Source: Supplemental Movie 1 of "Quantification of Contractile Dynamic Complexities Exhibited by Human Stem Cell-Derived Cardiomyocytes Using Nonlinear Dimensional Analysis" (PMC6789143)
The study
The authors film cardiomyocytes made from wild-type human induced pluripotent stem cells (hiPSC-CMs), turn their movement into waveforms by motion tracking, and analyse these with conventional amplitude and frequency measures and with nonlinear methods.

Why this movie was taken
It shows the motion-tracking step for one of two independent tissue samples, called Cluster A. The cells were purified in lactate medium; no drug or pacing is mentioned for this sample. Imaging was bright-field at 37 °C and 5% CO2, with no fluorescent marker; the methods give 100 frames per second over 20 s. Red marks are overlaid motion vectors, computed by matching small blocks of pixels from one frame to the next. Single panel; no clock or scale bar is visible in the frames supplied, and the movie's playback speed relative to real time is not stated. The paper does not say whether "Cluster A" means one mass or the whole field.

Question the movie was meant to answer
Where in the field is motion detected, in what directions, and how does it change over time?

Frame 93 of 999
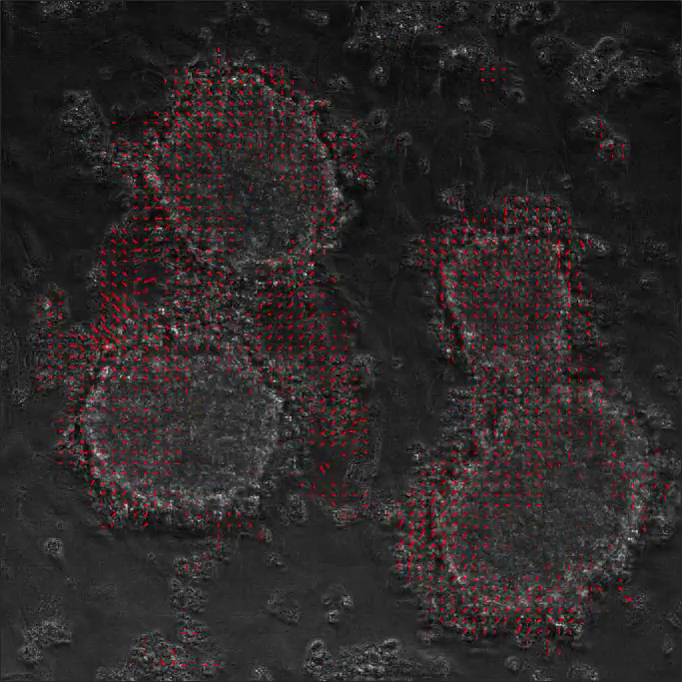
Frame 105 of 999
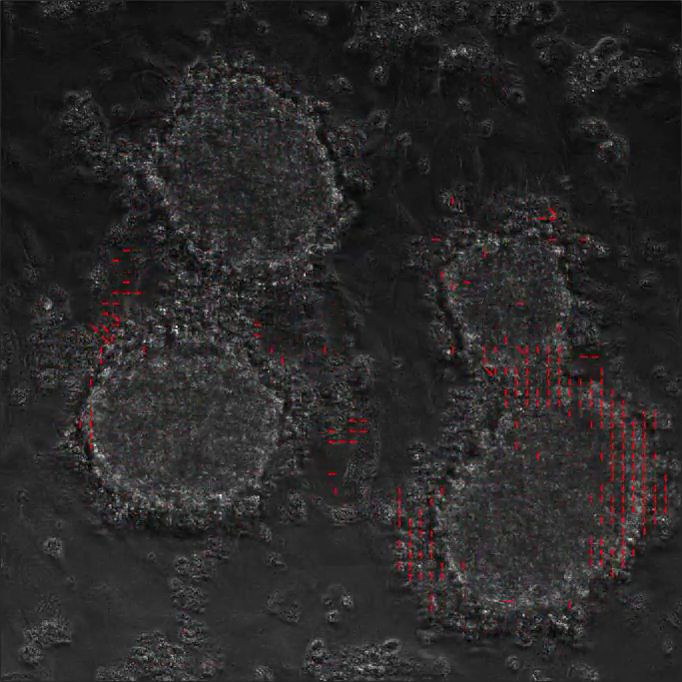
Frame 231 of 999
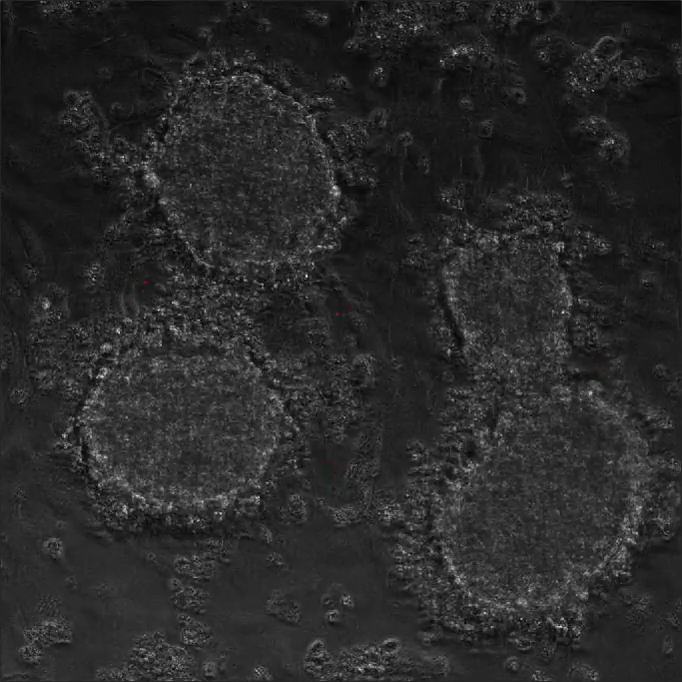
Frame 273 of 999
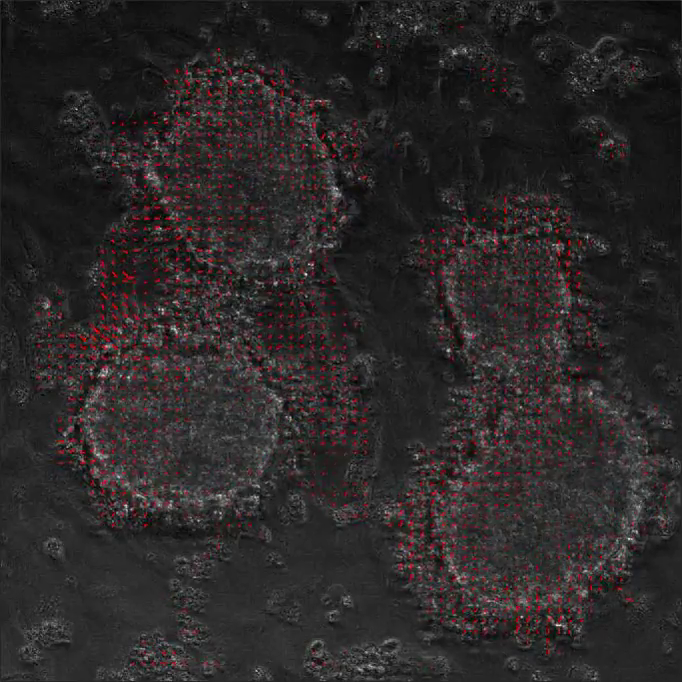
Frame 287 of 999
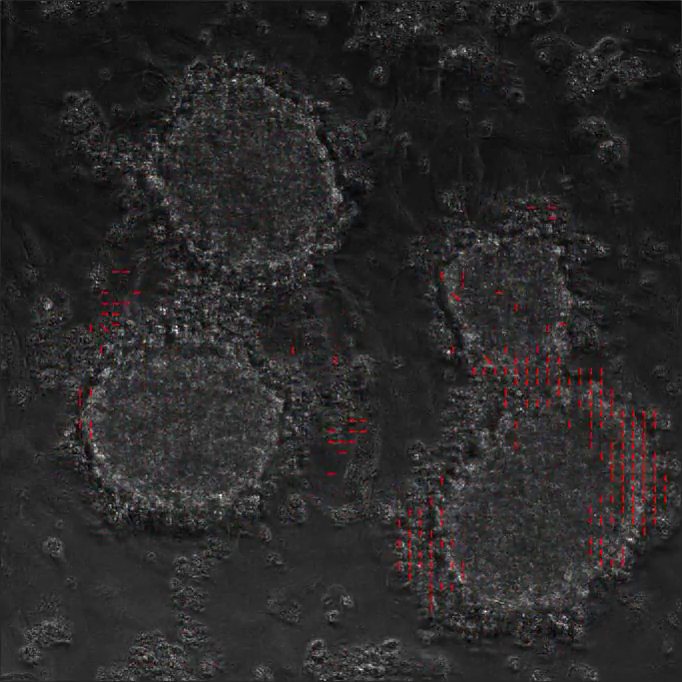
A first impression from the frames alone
One flank starts moving first on all six beats, and two pairs with no visible thick connection stay locked to it. Seen: onsets at about frames 81, 263, 447, 629, 809 and 989 all begin at the upper-left mass, usually its outer flank. All four masses move within two to four frames, and the pairs never drift apart over six beats. Established: two uncoupled spontaneous pacemakers normally drift in phase, while thin non-myocyte bridges or substrate strain can entrain cardiomyocytes. Inference: a pacemaker or early-activated site lies near that flank, and the sparse gap carries coupling that the image barely shows. The flank may instead just cross the tracker threshold first because it is more compliant.

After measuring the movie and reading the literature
One heart-cell clump moves first; all stay locked
In a dish of human stem-cell heart muscle, the outer edge of one clump starts moving about a fiftieth of a second before its three neighbours on all six beats filmed. The gap said to separate the two pairs of clumps contains faint fibres and nearly closes at its lower end, so their shared rhythm is unsurprising.

What cannot be tested comes first: there is no voltage, calcium or cutting experiment, so neither a pacemaker nor electrical coupling is shown. What follows is mechanical timing in one field of four clumps, plus one second field.

The first reader said that the upper-left mass starts every beat from its outer flank, and that the left and right pairs stay in step without a visible thick connection.

The onset claim holds. In the authors' vectors the upper-left flank is first of the four masses in six of six beats: 18-52 active tiles in the first active frame, against none in the other three. I tested this separately from the grey image with the red marks masked. Median onset at the flank precedes the other three masses in five of five complete beats at three fixed thresholds, and at 20% of each block's own peak. The lead is about 10-30 ms, close to one readable sample.

Three measurements cut against a unique flank site. A detached clump at the top is equally early in the vectors in five of six beats, and earlier in three of five when scaled to its own peak. Coarser projected regions put the lower-left mass edges level with the flank. A noisier measure, using only the four earliest blocks per mass, put the lower-right mass first in three of five beats.

The locking claim holds too: half-rise differences between pairs vary by about two frames over five beats, and the published waveform shows 11 regular beats. In Supplemental Movie 2 the lower-right mass has most early tiles in four of four beats, and the other regions follow at once.

What fails is the puzzle. Brightened, the gap shows thin processes and small clumps. At its lower end the moving territories come within one or two 11-pixel tiles, and Figure 1b shows them almost joined. Inference: outgrown cells make this field one network. Myocytes joined through one or two fibroblasts are known to synchronise with delays of about 1-11 ms.

A pacemaker at the flank remains possible, at about 40%. Simple amplitude is not a full account, since the left bridge moves more but later. But in stem-cell cardiomyocyte sheets with electrodes, contraction did not follow electrical order, and an off-screen pacemaker is possible.

I found no mention of onset order or coupling in the paper or in the supplement pages viewed. My judgement: real, repeatable, ordinary.

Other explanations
These overlap and do not sum to 1.
1. Mechanical order only (compliance, shorter excitation-contraction delay, or faster shortening at the flank) with excitation starting elsewhere in the field: about 35%. For: lead of one sample; ties; PMC7511828. Against: lead persists at 20% of local peak in 5 of 5 beats. Test needed: voltage or calcium mapping, not possible here.
2. Pacemaker outside the field, entering near the flank and top clump: about 20%. For: flank is on the outer side and the detached clump is equally early. Against: nothing; cannot be excluded.
3. Coupling between the pairs by substrate strain alone: about 5-10%. For: scattered clumps move with the masses. Against: cellular material in the gap makes it unnecessary. Test needed: cutting the gap.
4. Independent pacemakers with equal rates by chance: about 1%. Against: no drift in five beats, single waveform over 11 beats, same in a second field.
5. Compression or overlay artefact: below 5%. Against: vectors come from the original images; onset frames fall at different places relative to keyframes; zero tiles in the other three masses in 6 of 6.

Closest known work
Nearest: PMC7511828 (opened): motion vectors with field potentials in hiPSC-CM sheets; spontaneous excitation comes from one region but contraction starts at multiple sites, not in electrical order. Same: motion-vector onset in spontaneous beats. Differs: one flat sheet, with electrodes, against four raised masses. It warns against reading a pacemaker from first motion.
PMC3123623 (opened): cardiomyocytes joined through one fibroblast synchronise with 0.67-2.2 ms delay, through two 11 ms; synchrony can lapse and recover. Same: locking across non-myocytes, with delays shorter than one sample here. Differs: designed single-cell chains.
Abstract only: PMC8313529 (spheroids, mechanical communication), PMC8178324 (cluster interval synchrony), PMC5797104 (mechanical entrainment theory).
Left as new: only the description of onset order and constant phase in this one field (with a similar second field).

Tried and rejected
Projecting displacement on its peak direction to time onset: passive pulling first moves some regions backwards, biasing onset late; still reported because it ties LL edges with the flank. Earliest-four-blocks per mass: favours large masses and went against a per-beat flank lead (LR earlier in 3 of 5); replaced by block medians and 20th percentiles. Velocity cross-correlation lags (0 to 8 frames, r 0.65-0.82) are too coarse to be conduction delays. No conduction velocity is claimed. Arrow lengths were not used.

